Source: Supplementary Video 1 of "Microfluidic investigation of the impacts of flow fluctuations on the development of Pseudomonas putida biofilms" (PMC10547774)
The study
The authors grow wild-type P. putida KT-2442 biofilms in a straight PDMS-on-glass microfluidic channel (400 µm wide, 60 µm deep), feed them M9 medium with glucose under steady flow or flow alternating between low and high shear stress, and image them for 48 h on a confocal microscope.

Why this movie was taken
It follows biofilm on the channel sidewall, more than 24 h into growth, across a switch from low (0.05 Pa) to high (6.9 Pa) shear stress. Single panel, fluorescence. The strain carries no fluorescent gene; green is most likely SYTO-9, the nucleic acid stain used in the paper, marking cells (the caption does not name the dye). Flow runs from left to right. One image every 5 s; the printed clock runs from 0 to 345 s. Scale bar 20 µm. The fluctuation frequency used and the exact moment of the switch are not stated.

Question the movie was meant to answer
What, if anything, happens to the sidewall biofilm around the change in shear stress, when, and where?

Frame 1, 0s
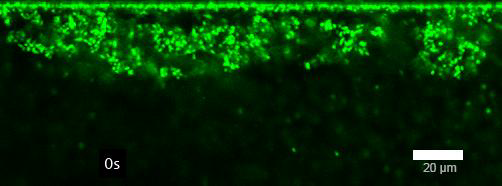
The sidewall carries a mature, patchy biofilm: Pseudomonas putida cells held in clusters by a matrix they secrete themselves, with medium flowing past the exposed side. In other work on P. putida, the large adhesin LapA anchors cells to surfaces, while LapF, polysaccharides and some extracellular DNA help bind cells to one another. The resulting material is viscoelastic: it can stretch under load, but it yields if stress exceeds its cohesion or its grip on the wall. Flow therefore both delivers glucose and oxygen and pulls on the colony. The coming rise from 0.05 to 6.9 Pa, nearly 140-fold, tests whether this community holds, deforms or tears away.

At 0 s the colonies are in place, probably still under low shear, though the switch time is unknown. Stained cells line the wall in a nearly continuous layer, and several clusters reach roughly 25–30 µm into the channel, separated by sparser gaps. The dark pockets between cells are probably unstained matrix or fluid-filled space; the faint haze could be out-of-focus cells or stained extracellular DNA. The lumen holds only scattered dim cells, either drifting or attached to the glass out of focus. The protruding outer edges should feel the greatest drag, but a single frame cannot show their strength.

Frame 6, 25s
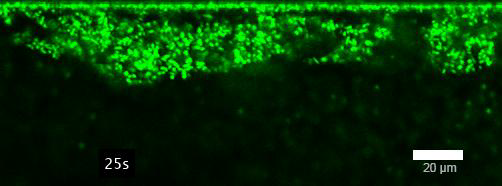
The biofilm deforms abruptly but stays attached, most likely because the high-shear phase has begun. Its clusters barely move through 15 s. By 20 s, cells crowd into the formerly sparse, hazy outer part of the large upstream colony, and this filling continues more slowly to 25 s. The farthest downstream cluster shifts about 3 µm with the flow, while the wall-lining layer holds. Faint streaks in the lumen at 20 s fit faster-moving cells, supporting a switch between 15 and 20 s.

Division is far too slow to add so many cells in seconds. Drag has probably pushed matrix-bound cells into this optical plane from other depths or from upstream. A focus shift does not explain the 20 s jump, because the dim lumen cells are then as sharp as before; by 25 s the brightest of them has dimmed by about a quarter, so a small shift may be starting. The wall layer cannot settle this, since a vertical wall looks much the same at any depth. A fast jump followed by slower rearrangement suits a viscoelastic matrix, but recoil has not been tested. Most dim lumen cells keep their positions, so they are attached, probably to the glass, rather than drifting.

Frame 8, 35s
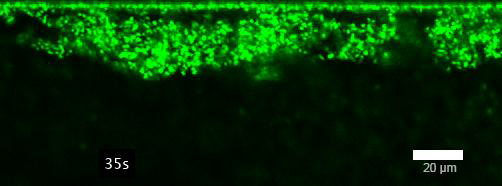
The colony keeps creeping downstream under sustained load while the wall layer holds. Cells at the outer tip of the large upstream colony move about 3 µm with the flow by 30 s, then only about 1 µm more by 35 s, and the tip sinks 1–2 µm toward the wall. Cells on the colony's inner side move about half as far and the wall layer stays put, so the colony is being sheared internally as well as carried along. The slowing suggests a viscoelastic matrix whose stretched polymers take up more of the load, though permanent yielding remains possible.

Cells also become denser in the middle stretch of biofilm, and a blurred lobe about 10 µm wide appears beyond its outer edge at 30 s, brightens and shifts downstream by 35 s. Growth is far too slow, so this is probably matrix-bound biomass dragged in from another depth. However, the attached lumen cells fade to less than half their brightness over the same 10 s, and some near the downstream clusters shift up to about 1 µm with the flow. The optical plane has therefore probably moved relative to the glass, perhaps because higher pressure flexed the channel, and some of the new biomass may simply have come into view. No cluster visibly detaches.

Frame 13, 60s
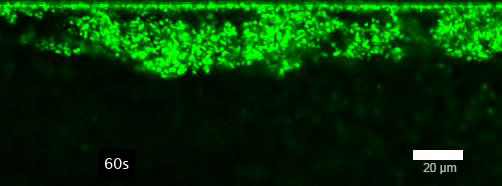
The biofilm keeps flowing slowly under load like a viscous material, without breaking. Cells at the outer tip of the large upstream colony creep another 5–6 µm downstream, about 0.2 µm/s, while those on its inner side, some 7–10 µm from the wall, still move about 3 µm. A sparse, dark gap separates that inner side from the fixed wall layer, so the colony partly slides past the wall rather than standing on it in this plane. Its visible anchorage is the middle stretch, where biomass reaches the wall: there motion rises steadily from about 1 µm near the base to 3–4 µm halfway out, so the matrix is shearing internally while adhesion holds. The motion continues with only modest slowing, so my earlier suggestion that stretched polymers were taking up the load looks weaker; matrix bonds are probably breaking and re-forming, though recoil remains untested.

The hazy lobe beyond the middle stretch sharpens into a compact group of cells by 40–45 s, so this biomass now lies in the optical plane. It travels about 8 µm, farther than the colony tip, and is pressed about 1 µm toward the wall. The farthest downstream cluster also leans downstream and flattens, which probably lowers its drag. The upstream strand shifts downstream but remains connected. No cluster visibly detaches.

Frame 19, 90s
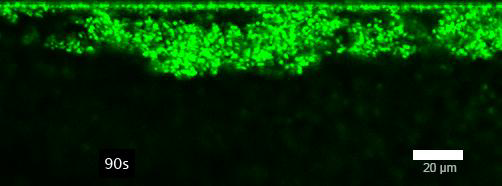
The biofilm keeps creeping downstream under sustained load, but more slowly, and it still holds together. The outer tip of the large upstream colony advances about 4–5 µm in 30 s, near 0.15 µm/s against 0.2 before, in small steps with no sudden slip. Cells on its inner side move almost as far, about 3–4 µm, so the colony now travels nearly as a block past the wall and also lifts about 1 µm away from it, across the sparse gap beneath. Dense packing may have stiffened it. The slowing gives back some weight to the idea that stretched matrix or tighter packing is taking up load; slow viscous yielding probably continues alongside, and only unloading could separate them.

Most of the shear is in the middle stretch, whose base moves less than 1 µm while its outer lobe moves 6–7 µm and broadens. The notch between lobe and colony partly fills, perhaps with biomass carried in from other depths. The outer part of the upstream strand nearly keeps pace with the colony while its inner part moves only about 1 µm, so the connection is being stretched. The farthest downstream cluster moves much less. The wall layer stays fixed, and no cluster visibly detaches.

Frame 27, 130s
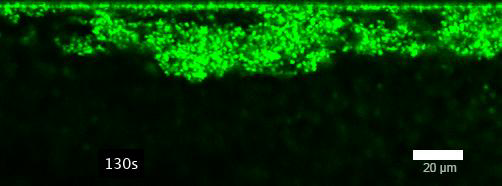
The biofilm keeps creeping under load, but the motion is fading. The large upstream colony advances about 3–4 µm in 40 s, near 0.1 µm/s on average and nearer 0.05 µm/s by the end, with no sudden slip. This steady slowing strengthens the idea that stretched matrix or tighter packing is taking up load, although drag on the reshaped colony could also have fallen. The colony again moves almost as a block and lifts a further 1 µm or so from the wall, its inner side as much as its tip, while the middle lobe moves about 5 µm and is pressed 1 µm toward the wall. This opposite motion suggests that the joined mass is tilting over the anchored middle stretch.

Strain also concentrates upstream. The trailing side of the colony moves downstream faster than the inner part of the upstream strand, and the bridge between them thins as darker gaps open. Matrix links there are probably stretching or failing locally, a possible weak point, though some connection remains in this plane. A faint, smooth border spanning the notch to the middle lobe may be drawn-out matrix. The wall layer holds, and no cluster visibly detaches.

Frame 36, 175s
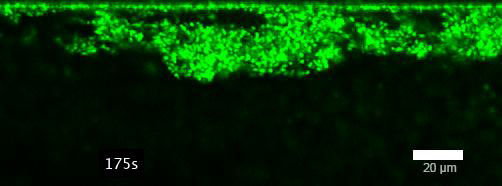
The biofilm is still yielding to the flow, but slowly: about 160 s after the load probably rose, the outer tip of the large upstream colony advances roughly 3 µm in 45 s, near 0.07 µm/s, in uneven small steps. The tip reaches no farther into the lumen, which gives no further support to turning. Continued motion at this low rate fits slow viscous rearrangement of matrix bonds on top of stretched or compacted material.

The outer lobe of the middle stretch travels 3–4 µm while cells nearer the wall move about 1–2 µm and the wall layer stays fixed, so internal shear continues there too. The faint border I read as drawn-out matrix moves with the lobe and partly resolves into individual cells, so it was probably a cell layer just out of plane, perhaps held by matrix. The upstream bridge remains sparse but does not clearly break, and no cluster visibly detaches.

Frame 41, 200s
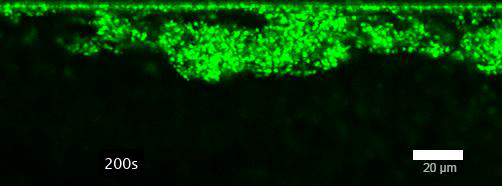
A local failure now interrupts the slow creep: the farthest downstream cluster yields suddenly, most likely because matrix links near its base gave way. By 180 s its outer edge bulges about 3 µm farther into the lumen, and it gains another 3 µm by 200 s, while its upstream edge moves roughly 7 µm downstream. Dark space opens between it and the wall layer. Cells left along the wall suggest the break ran through the biofilm rather than at the wall, so cohesion failed before adhesion.

Neighbouring clusters and attached lumen cells do not jump, which argues against a new shear step or stage drift. Biomass pulled in from another depth or a drag on the cluster from beyond the field could contribute. A small, dim group of cells still lies in the widening gap, possibly tethering it upstream. It now protrudes farther and probably feels more drag, but has not visibly detached. The large upstream colony keeps creeping, about 2 µm in 25 s.

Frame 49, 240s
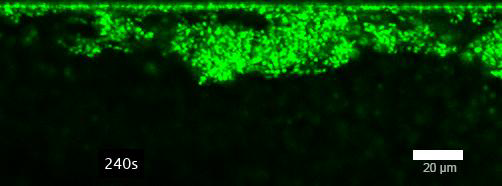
The large upstream colony speeds up again, probably because its upstream tether is failing. Its dense outer mass advances about 3–4 µm in 40 s, and roughly half of that comes in the last 15 s, at about 0.10 µm/s against 0.07 before; cells at the very tip move somewhat faster. The edge of the colony's inner shoulder moves at least as far, while the upstream strand barely shifts. The gap between them roughly doubles, to about 8 µm, leaving only faint haze across it, so any remaining link is thin or lies mostly outside this plane. This corrects my reading that the creep was simply fading: damage to matrix links may now outpace stiffening.

From about 235 s the colony's upstream face also hollows as cells dim or leave this plane, and a small group of cells sticks out at the tip. Flow is perhaps eroding the face, or the colony is rolling cells out of the plane; no departing cells are seen. The middle lobe moves only about 3 µm, so the colony is pushed against it. The farthest downstream cluster shifts a few micrometres more but remains, and the wall layer holds.

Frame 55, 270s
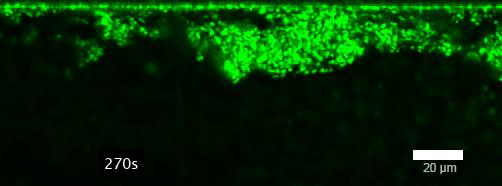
The large upstream colony is now losing material from its upstream side as well as creeping downstream, probably because the matrix there is losing cohesion. Its dense mass advances about 3 µm in 30 s, near 0.1 µm/s, holding its faster pace without accelerating further, yet its upstream face retreats about 12 µm. Motion of the mass alone cannot explain that. The small group at the tip is gone by 255 s, and by 260 s the face has reduced to haze, with a thin tail of cells hanging from the inner shoulder. Small-scale erosion now looks likelier, although cells rolling out of this plane remain possible because none is caught departing and blurred biomass persists there.

The upstream strand also changes abruptly by 245 s: its outer part swings into the lumen and thins, and its remaining cells fade from the gap, which widens to roughly 11 µm. Faint haze still spans the gap, so a link may persist outside this plane. The middle lobe moves only about 2 µm, probably buttressing the colony from downstream, while the wall layer holds.

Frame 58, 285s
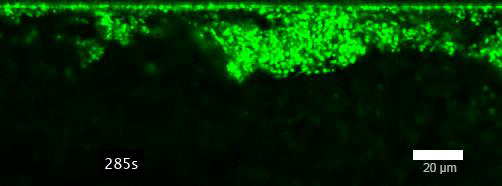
The large upstream colony keeps losing cells from its upstream face, which suggests that matrix bonds there are failing faster than the whole mass yields. By 275 s the tail hanging from the inner shoulder has swung about 5 µm downstream and 2 µm farther into the lumen; it dims by 280 s and is gone by 285 s. The shoulder fades to haze over the same period: its sharp cells retreat roughly 6–8 µm, but blurred biomass retreats only 3–4 µm. A thin, slanting row of cells remains along the new edge, perhaps held by stretched matrix. Flow-driven erosion fits this sequence, but the remaining blur means that some cells may have rotated out of this plane instead.

The dense mass advances only about 1 µm, near 0.06 µm/s against 0.1 before. Buttressing by the middle lobe, which also moves about 1 µm, may contribute. Across the gap, cells at the downstream end of the upstream strand fade too, while faint haze still spans the space between strand and colony; the link is thinner or leaving the plane, but not clearly severed. The farthest downstream cluster's outermost part leaves the view, by displacement or detachment. The wall layer barely changes.

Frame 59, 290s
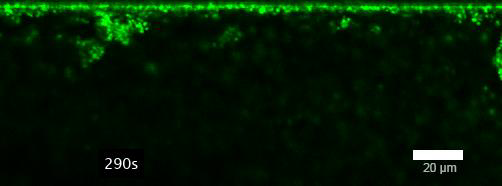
The sidewall biofilm sloughs: within one 5 s interval the large upstream colony, the joined middle lobe and the thinner stretch downstream vanish together, clearing roughly 120 µm of wall of biomass up to about 29 µm thick. The wall layer and a few small cell groups remain. Where the middle stretch reached the wall, the break therefore probably ran through the matrix just above the base: cohesion failed before wall adhesion. The root of the upstream cluster and the attached lumen cells stay in place, so a focus shift or stage drift cannot explain the loss.

The downstream arm of the upstream cluster recoils in the same interval. Its cells spring 1–2 µm upstream and up to 1 µm toward the wall and pack together again, and the haze that spanned the gap disappears. The arm was therefore still pulled by the colony through a thin link, and at least part of its stretch was elastic.

Rupture comes about 270 s after the presumed rise in shear, which suggests damage accumulating under sustained load rather than the initial jump tearing the colony away. The thinned link and eroding face probably concentrated stress on the remaining attachments; the slowing at 285 s was not recovery. A new pressure pulse or impact from upstream is possible. The dense mass at the downstream limit of view could be detached biomass or the displaced downstream cluster.

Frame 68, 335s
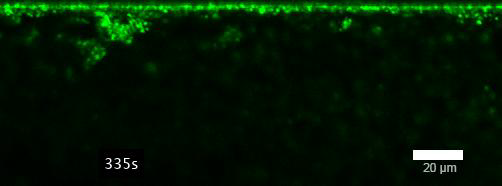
The sidewall biofilm settles into a stable remnant after sloughing, probably because the most exposed, weakly bound biomass has gone and what remains is low or better anchored. The cleared stretch keeps its wall layer and small cell groups nearly unchanged for 45 s. The surviving upstream cluster holds, its outer lobe creeping only about 1 µm downstream. Its recoiled arm neither springs back further nor stretches out again. The elastic part of its recovery was therefore essentially complete by 290 s, much faster than the preceding creep, and the flow alone no longer extends it now that the colony has stopped pulling.

The dense mass at the downstream limit creeps out of view rather than being swept off: it retreats about 3 µm by 300 s and is gone by 310 s. At 6.9 Pa, free biomass this far from the wall would cross the field within milliseconds, so the mass was still attached or had lodged against something. That favours the displaced downstream cluster over freely drifting debris; its later fate is unseen. Regrowth is far too slow to show here, but the retained cells could probably reseed the wall.

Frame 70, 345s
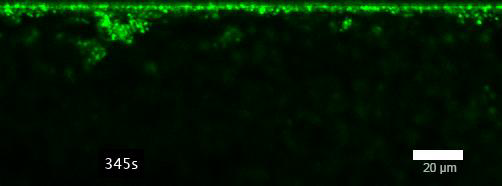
The remnant biofilm does not visibly change over these last 10 s: the surviving upstream cluster, its outer lobe, the small cell groups along the cleared stretch and the wall layer all keep their positions. Since shear is probably still high, what remains appears able to carry that load, at least for the minute or so since sloughing. Survival may reflect a lower profile, stronger matrix or shelter, which this movie cannot separate.

Taken together, the sidewall biofilm probably met the higher shear between 15 and 20 s, deformed at once, then crept while its upstream link thinned, before its protruding middle colonies tore away between 285 and 290 s. The upstream arm recoiled 1–2 µm at that moment, so the link was still under tension and the matrix there kept some elasticity after minutes of creep. The cells left along the wall indicate that cohesion within the matrix failed before adhesion to the wall. The delay favours accumulated damage over instant rupture, but this is one event with an inferred switch time, and the colony that detached offers no recovery test of its own.

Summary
Pseudomonas putida cells build clusters along the sidewall, held together by a secreted matrix that resists flow by stretching, rearranging and gripping the wall. At 0 s several colonies reach 25–30 µm into the channel above a nearly continuous wall layer. Between 15 and 20 s the biofilm deforms abruptly and cells crowd into this optical plane, too fast for growth and probably because higher drag carries them in. The large upstream colony then creeps downstream past a sparse gap beside the wall, soon moving nearly as a block, while the middle stretch that anchors it shears internally. The colony slows from about 0.2 µm/s before 60 s to about 0.05 µm/s around 130–165 s. The farthest downstream cluster yields at 180–200 s. From about 230 s the large colony speeds up to about 0.1 µm/s as its upstream link thins, and from about 235 s its upstream face loses cells. Between 285 and 290 s this colony, the middle lobe and the thinner stretch downstream vanish together, and the surviving upstream arm recoils 1–2 µm. The wall layer, an upstream cluster and small cell groups remain, almost unchanged to 345 s.

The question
The sidewall biofilm deforms, creeps and then sloughs, and the movie shows this sequence clearly. The 15 s and 20 s frames bracket the first jump, frames from 25 to 285 s show creep and local failure, and the 285 s and 290 s frames bracket the loss of roughly 120 µm of protruding biofilm. Nearby structures stay in place then, so stage drift or defocus cannot explain the loss. The movie only partly answers how this relates to the shear change: the switch is not marked, and 15–20 s is my inference from the deformation. If that is right, the main detachment came about 270 s later. It is one event, without a steady-flow control.

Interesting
First, rupture is delayed and follows thinning of the upstream link, which was still under tension: when the colony leaves, cells in the upstream arm spring back within 5 s. The matrix thus kept some elasticity after minutes of creep, consistent with the relaxation time near 18 minutes described as common in biofilms (PMC8352988). Damage may accumulate until the remaining bonds fail. I am moderately confident, though a pressure pulse or an impact from upstream could contribute. Repeated steps to different stresses, with flow rate recorded, would test whether failure time falls as stress rises.

Second, cells remain along the wall after sloughing, suggesting that matrix cohesion failed before adhesion where the middle stretch met the wall. I am fairly confident, although dye taken up by the PDMS could add to the wall signal, and one plane cannot show attachments to the glass. Labelled LapA and LapF, which other work links to surface and cell–cell binding (PMC5094663), mutants affecting cohesion, and post-sloughing regrowth would test what holds this layer and whether it reseeds the biofilm.

Third, cells crowd into the plane within seconds of the presumed switch. Drag may compact the colony or sweep biomass along the wall's depth; I am fairly confident the 20 s jump is mechanical but unsure which. Attached lumen cells fade between 25 and 35 s, so a small shift of the optical plane, perhaps from channel flexing, may add to the later filling. Fast volumetric imaging of constitutively fluorescent cells, with a return to low shear, would separate compaction, displacement and focus, and measure recoil of whole colonies.

